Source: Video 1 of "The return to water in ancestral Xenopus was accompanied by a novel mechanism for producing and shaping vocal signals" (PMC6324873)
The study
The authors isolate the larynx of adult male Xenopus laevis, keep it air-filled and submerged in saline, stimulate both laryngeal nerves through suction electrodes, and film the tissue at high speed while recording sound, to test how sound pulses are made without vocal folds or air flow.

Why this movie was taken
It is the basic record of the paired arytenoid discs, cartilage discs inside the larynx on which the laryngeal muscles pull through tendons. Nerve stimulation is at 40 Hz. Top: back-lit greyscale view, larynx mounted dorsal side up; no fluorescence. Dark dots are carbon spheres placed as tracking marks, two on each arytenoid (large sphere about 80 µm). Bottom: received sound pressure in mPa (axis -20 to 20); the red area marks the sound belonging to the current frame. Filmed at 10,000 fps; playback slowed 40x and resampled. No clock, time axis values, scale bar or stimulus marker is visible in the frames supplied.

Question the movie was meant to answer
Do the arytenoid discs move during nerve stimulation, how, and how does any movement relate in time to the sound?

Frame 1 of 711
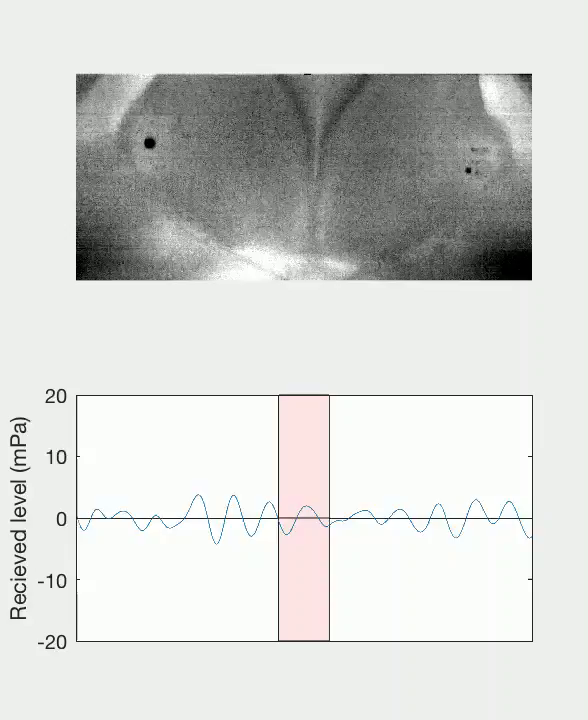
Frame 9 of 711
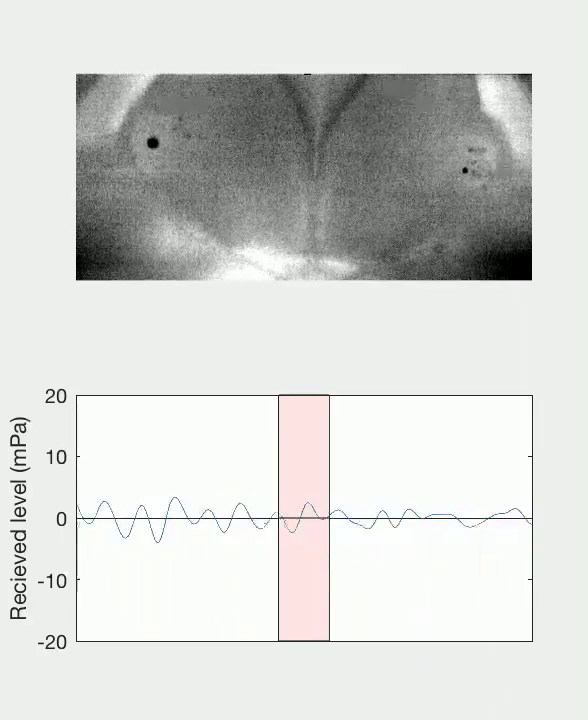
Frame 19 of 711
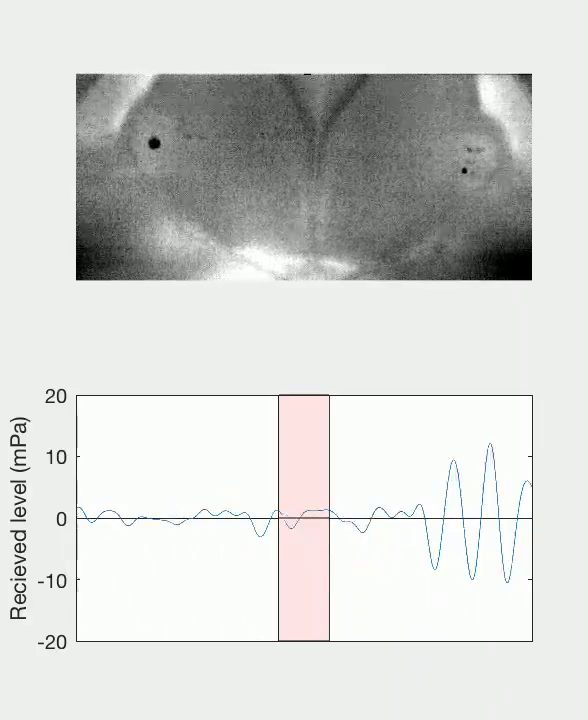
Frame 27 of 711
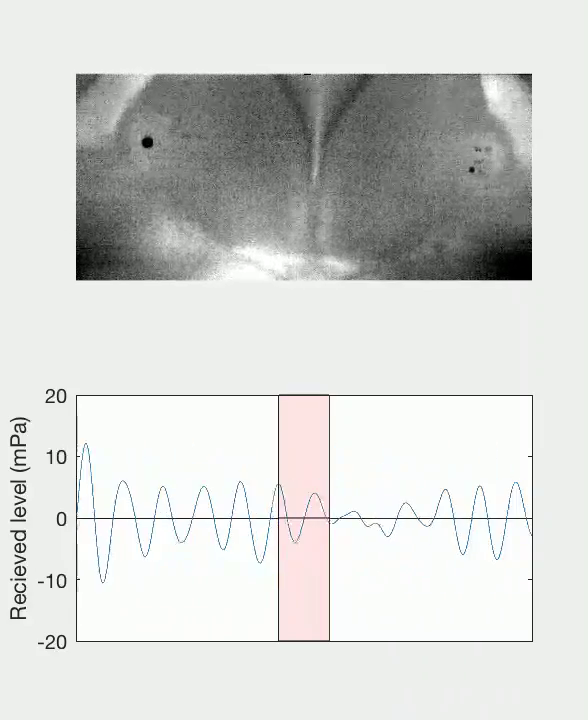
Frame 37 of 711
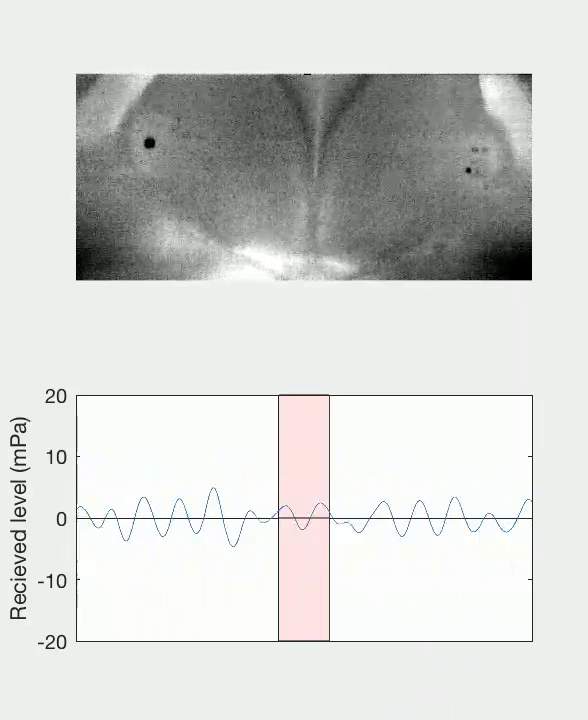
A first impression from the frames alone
The lateral parts of the discs move while the seam is still shut, as if the contact is loaded and then released. Seen: during closing, the spheres creep a further 5–10 µm medially after the slit has gone. Before the next click they edge outward while the seam is still dark at frame 21, and the slit opens as the sound starts. These shifts are near the resolution limit. Inference: the discs may flex, roll or compress medial tissue at contact. A liquid film or adhesion could hold the medial edges until muscle force exceeds it, storing elastic energy that is then released quickly. Such a latch would turn a millisecond-scale muscle twitch into a faster trigger. A gap too narrow or too oblique to pass light is a simpler explanation.

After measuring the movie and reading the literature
Frog voice discs strain, then snap apart
In one larynx, the right side of the paired voice-box cartilages creeps outward by about 4-6 micrometres while the seam is still dark, and then both sides jump apart with the click, much as the authors already plot and explain by a liquid film that breaks.

The clawed frog clicks by pulling two cartilage discs apart. The first reader thought the outer parts of the discs move while the seam is shut, as if the contact were loaded and then released.

The decisive tests cannot be run here. The file gives 0.70 ms per frame, not the 0.1 ms needed to compare medial and lateral parts, and nothing measures force, energy or a change of fluid. The one substitute I could run failed to hold: at matched separation the seam was darker on opening in pooled data, but in only 4 of 6 within-cycle matches. Apparent lag of the medial edges is no better, because lateral flecks lag as much.

What is seen, in one larynx, is this. After the slit darkens, the spheres approach by a further 0.71 px, about 5 µm in total, in 20 of 20 cycles. Before the jump the right sphere creeps outward in 12 of 12 scorable cycles, by 0.63 px (4-5 µm), with the slit dark. The left sphere moves outward in 0 of 12; it stays medial. Separation rises in 11 of 12, by about 3 µm. Windows earlier in the shut phase show separation rising in 0 of 14. Then both spheres jump at about 50-55 mm/s, and the main cluster of sound onsets falls in the same file frame. Frame 21, cited as the shut-seam frame, is the start of that jump: separation has grown 2.7 px while the slit is still dark.

The dark seam itself does not require a latch. The slit is equally dark over the last 1-2 px of closing, so a gap too narrow to pass light is enough. Sphere rotation and an earlier right-side pull also remain possible.

The mechanism is better supported in the source paper than in this movie. The authors report that a capillary liquid bridge holds the discs during isometric contraction and then ruptures. Fig 1F plots a slow rise to about 4 µm before "Fluid meniscus breaks". Fig 1E plots the right marker rising before the left. Water injection lowers disc velocity and abolishes sound. Their gap width is marker displacement, so it already contains the motion described here.

Elastic storage, medial deformation and hysteresis were not found in the text read, and remain untested. Joint cracking is the nearest relative in another organ that I opened. What is left as new is a count of the one-sided foot in one larynx. The observation is partly confirmed, the fluid-hold idea is already published in the source, and interest is low.

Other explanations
(a) Optical threshold: a gap of a few µm passes no light. For: closing shows the same dead zone. Against: only the unreliable hysteresis (pooled p=0.001, within cycle 4/6). It does not by itself explain the sudden speed change. 0.65 for the dark seam, not exclusive of a hold.
(b) Right side pulled first, joined pair carried right. For: in the strict window both spheres shift right of baseline in 12/12 cycles. Against: the left shift is largely its continuing medial creep; seam position showed no shift beyond about 0.5 px scatter; right lateral border did not move while the right sphere did (0.05 against 0.87 px). 0.45 as a contributor.
(c) Sphere rolling or out-of-plane rotation. For: right flecks and border do not keep a fixed offset from the right sphere (-0.81 and -0.38 px, opening minus closing at matched sphere position). Against: nothing decisive in one view. 0.45 as a contributor.
(d) Compression delays faint seam detail. For: 84%, 54% and 19% of seam-area pixels exactly unchanged at 13-15, 17-19, 19-21. Against: in the slit rows only 8-22% were unchanged at the six early-opening frames, and it cannot make the foot of a high-contrast sphere. 0.2 for the hysteresis.
(e) Frame blending would raise, not lower, the early opening curve (inference). 0.1.

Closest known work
Nearest: PMC6324873, the source (opened): the same hold, rupture, pre-rupture foot and jump. Left over here: counts for the one-sided foot (right 12/12, left 0/12) and the medial creep (20/20), a description in one larynx; Fig 1E already plots the asymmetry for one pulse.
PMC4398549 (opened in passages): finger-joint cracking; surfaces resist separation by viscous adhesion, then part fast with sound; another organ, with cavity formation.
PMC10238090 (opened in passages): cites disc separation as the click source, no disc mechanics.
PMC9434652 (keyword search inside it gave no match; abstract): general latch and spring model, no fluid hold found.
PMC6413918 (abstract only): elastic recoil vibration organ of planthoppers.
Yager 1992: known only as cited in the source; not opened.

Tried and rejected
Seam hysteresis: pooled p=0.001, 0.0006 and 0.04 in three row bands, but within-cycle matched differences were -3.7, +0.5, -0.8, +0.9, -2.9, -3.0; dropped as evidence. After the jump the slit is brighter than in closing by 0.2, 3.7 and 6.8 units in the three bands: uneven, and not needed by any hold.
Medial edges lag the spheres on opening (-0.71 left, -0.79 right px), but the lateral flecks, which should not, lag as much (-0.81 px), so this is no proof of a medial hold. Left lateral border showed no lag (+0.11 px).
Mid-disc texture: near-zero shift throughout, probably fixed-pattern noise; cannot report strain. Seam centroid: too noisy.
My earlier count of 13/13 for the foot used phase 0.7-2.05, whose last points touch the jump; replaced by the strict window. Sound threshold was triggered early by ringing in several cycles.
The first reader's refutation test (same 0.1 ms frame) cannot be run at 0.7 ms per file frame.

